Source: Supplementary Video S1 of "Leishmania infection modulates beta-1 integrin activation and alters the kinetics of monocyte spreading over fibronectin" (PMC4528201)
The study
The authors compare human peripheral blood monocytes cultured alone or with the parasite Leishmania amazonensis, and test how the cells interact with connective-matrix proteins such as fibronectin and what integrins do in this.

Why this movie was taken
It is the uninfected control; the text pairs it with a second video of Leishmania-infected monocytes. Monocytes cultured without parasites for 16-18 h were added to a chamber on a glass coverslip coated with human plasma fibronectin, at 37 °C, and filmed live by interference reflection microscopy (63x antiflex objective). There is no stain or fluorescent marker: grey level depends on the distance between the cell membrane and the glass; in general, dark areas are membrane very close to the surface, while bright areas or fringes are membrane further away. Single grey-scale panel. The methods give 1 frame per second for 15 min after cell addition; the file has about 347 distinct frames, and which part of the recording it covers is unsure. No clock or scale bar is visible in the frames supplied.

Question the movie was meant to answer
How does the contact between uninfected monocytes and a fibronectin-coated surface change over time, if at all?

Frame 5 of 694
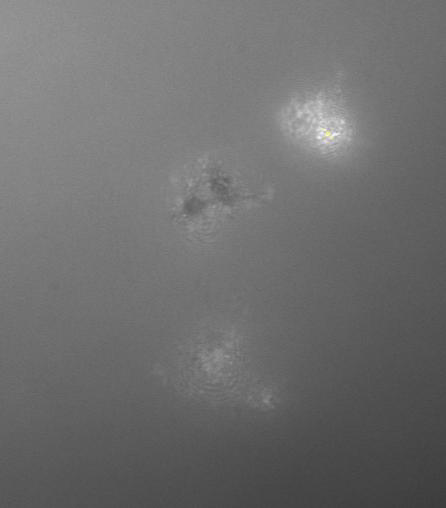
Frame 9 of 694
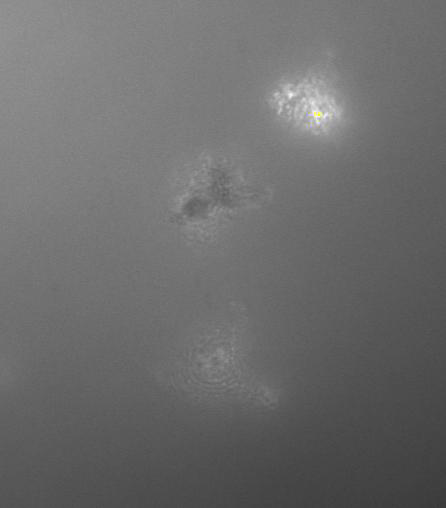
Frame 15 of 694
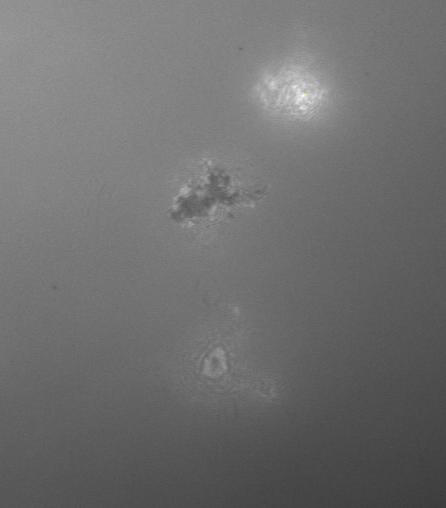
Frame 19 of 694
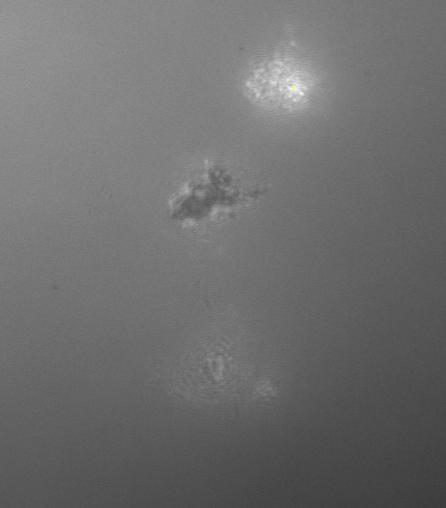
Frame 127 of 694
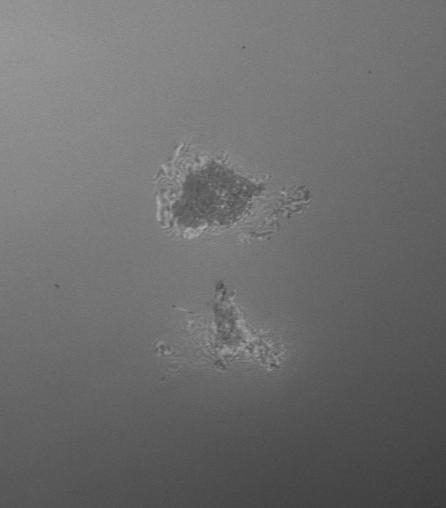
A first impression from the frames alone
Contact starts at a remote point and the gap back to the cell fills later. Seen: beyond the central cell's process a thin curved rim appears over bare ground. By frame 99 it surrounds a dark spot clearly separated from the main contact, and by frames 139-198 dark parallel streaks lie between that outpost and the cell. In the lower cell a pale flap toward the central cell (frame 40) leaves a dark foot (frames 60-80) before lasting contact forms under its own body (frame 99). Inference: a sheet or process held above the glass touches down tip first, and adhesion then spreads backward. The cause could be concentrated active integrins at the tip, or downward actin force there.

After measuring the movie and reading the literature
Monocyte flaps touch down ahead of the cell
In a film of two spreading immune cells, each landed a raised flap away from its main contact and made a separate dark patch there; in the one cell where the gap could be followed, it closed minutes later mainly because the main contact grew out to meet the patch.

What cannot be tested here comes first: nothing in the movie marks integrins or actin or measures height, so the proposed causes and the arched membrane remain inference. The direction of gap filling could be tested, and came out mainly against backward spreading in the one cell where it was readable.

The observation itself stands. Beyond the process of the central cell, specks appear at frame 65, a thin curved rim at 77-81 and a pale sheet at 85-93; by 97-103 a dark patch sits inside a bright ring. It grows from nothing at frame 95 to 174 pixels at 103, with 27-36 pixels of non-dark ground between it and the main contact, while the same threshold finds no dark pixels on bare ground. There is no drift, and periodic soft frames cannot explain a lasting structure. The lower cell lays down a pale flap at 37-45 and a dark foot at 61-71, before lasting contact under its body. That is 2 of 2 spreading cells.

The interpretation stands only in part. The central cell's main contact came first (1602 dark pixels at frame 41), and the outpost, at most about 219 pixels, is small beside the final 10,655; most area was gained contiguously. The outpost turns into streaks pointing at the cell, but on the joining line the main contact advances from 37 to about 65 pixels between frames 109 and 421, the outpost drops below threshold, a second flap arrives, and contact is continuous only near 589. That fusion argues against a separate fragment. In the lower cell dark patches appear with no readable direction.

In the infected movie, 1 of 3 separated landings became lasting contact, against 2 of 3 in the uninfected movie. These counts, by eye and from about three cells, cannot show an effect of infection, and the S2 body is hidden in a halo.

The best reading is a sheet lowered ahead of the main contact. A thin raised sheet can also look dark, so the first spot is less certain than the later streaks; the strip beside the process tip was also not quite featureless beforehand.

The paper reports areas and rates and mentions protrusions in infected cells, not remote landings. The nearest paper opened shows distal filopodial adhesions later overrun by the advancing sheet; separate first contacts are seen in T cells. The likeliest prior report could not be opened. New is only the broad monocyte flap: a new case of a known kind.

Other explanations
1. Continuous contact extending outward from the body to the spot: about 7%. Against: 27-36 px non-dark separation at first darkening and a rim over apparently bare ground. For: texture beside the process tip was above far ground; a thread below resolution or lost to compression is possible.
2. Separate fragment, neighbour or the floating third cell: about 5% in S1. The floating cell left upward by about frame 60, far from the spot; no object drifts in; the spot later fuses with the central cell. In S2 about 15-20%, because the body is hidden in a halo.
3. Dark as a higher-order fringe of a thin raised sheet rather than close contact: about 15-20% for the first spot (97-107), which sits in a bright ring and soon breaks up; about 10% for the later streaks.
4. Focus or compression artefact: under 3%. Some frames are soft at intervals, which blurs detail but does not make a structure that lasts through sharp frames.
5. A filopodium or retraction fibre links flap and cell all along: about 20% as part of the mechanism; fits the streaks.

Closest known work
NEAREST OPENED: PMC4167701 (passages): fibroblast filopodia form beta-3 integrin adhesions at the tip or base that lengthen when the advancing lamellipodium overruns them. Same: distal adhesion first, main sheet later reaches it, as in the central cell. Differs: thin filopodia, fibroblasts, integrin label. LEFT AS NEW: only that broad flaps of human monocytes do this on fibronectin, with a visible non-dark gap, in two cells.
PMC4657482 (passages): IRM of T cells; point-like contacts, one image with two contact spots at 26 s, then spreading. Differs: under a sedimenting cell, not a flap beyond an established contact.
PMC7281675 (passages): platelets probe with filopodia, then spread by lamellipodia. Differs: filopodia, platelets.
PMC9455874 (passages): modelling and RICM of neutrophils; active protrusion drives spreading. Differs: axisymmetric, on antibody.
PMC4361759 (passages): T-cell microvillus tips touch glass (TIRF).
PMC7922487 (passages): T-cell spreading rates.
PMC7425996: nothing relevant found.
UNREAD: Pierres 2003 (PMC1302774, not in the open collection) and Pierres 2008 (tiptoeing), the likeliest places for a prior report. Galbraith 2007 is from memory only and was not found.

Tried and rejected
Tip-to-body spreading as the way the gap fills: against in the central cell, unreadable in the lower. Drift: rejected. Automatic count of landings: 17 hits in S1 and 10 in S2, but three false hits on bare ground at lower left in S1 (persistence 0.38 or less) and S2 hits that coincide with passing cells, so it is not used to compare movies; it did flag the central outpost at frame 65 (281,193), 9 px off the prior footprint, persistence 0.90. The absolute dark threshold fails in the lower cell because of its halo (75 dark px at frame 101); a local-background kymograph was used instead. Micrometres: Figure 5C areas and the 125 nm pixel of a related set-up disagree by about two-fold, so pixels are kept.

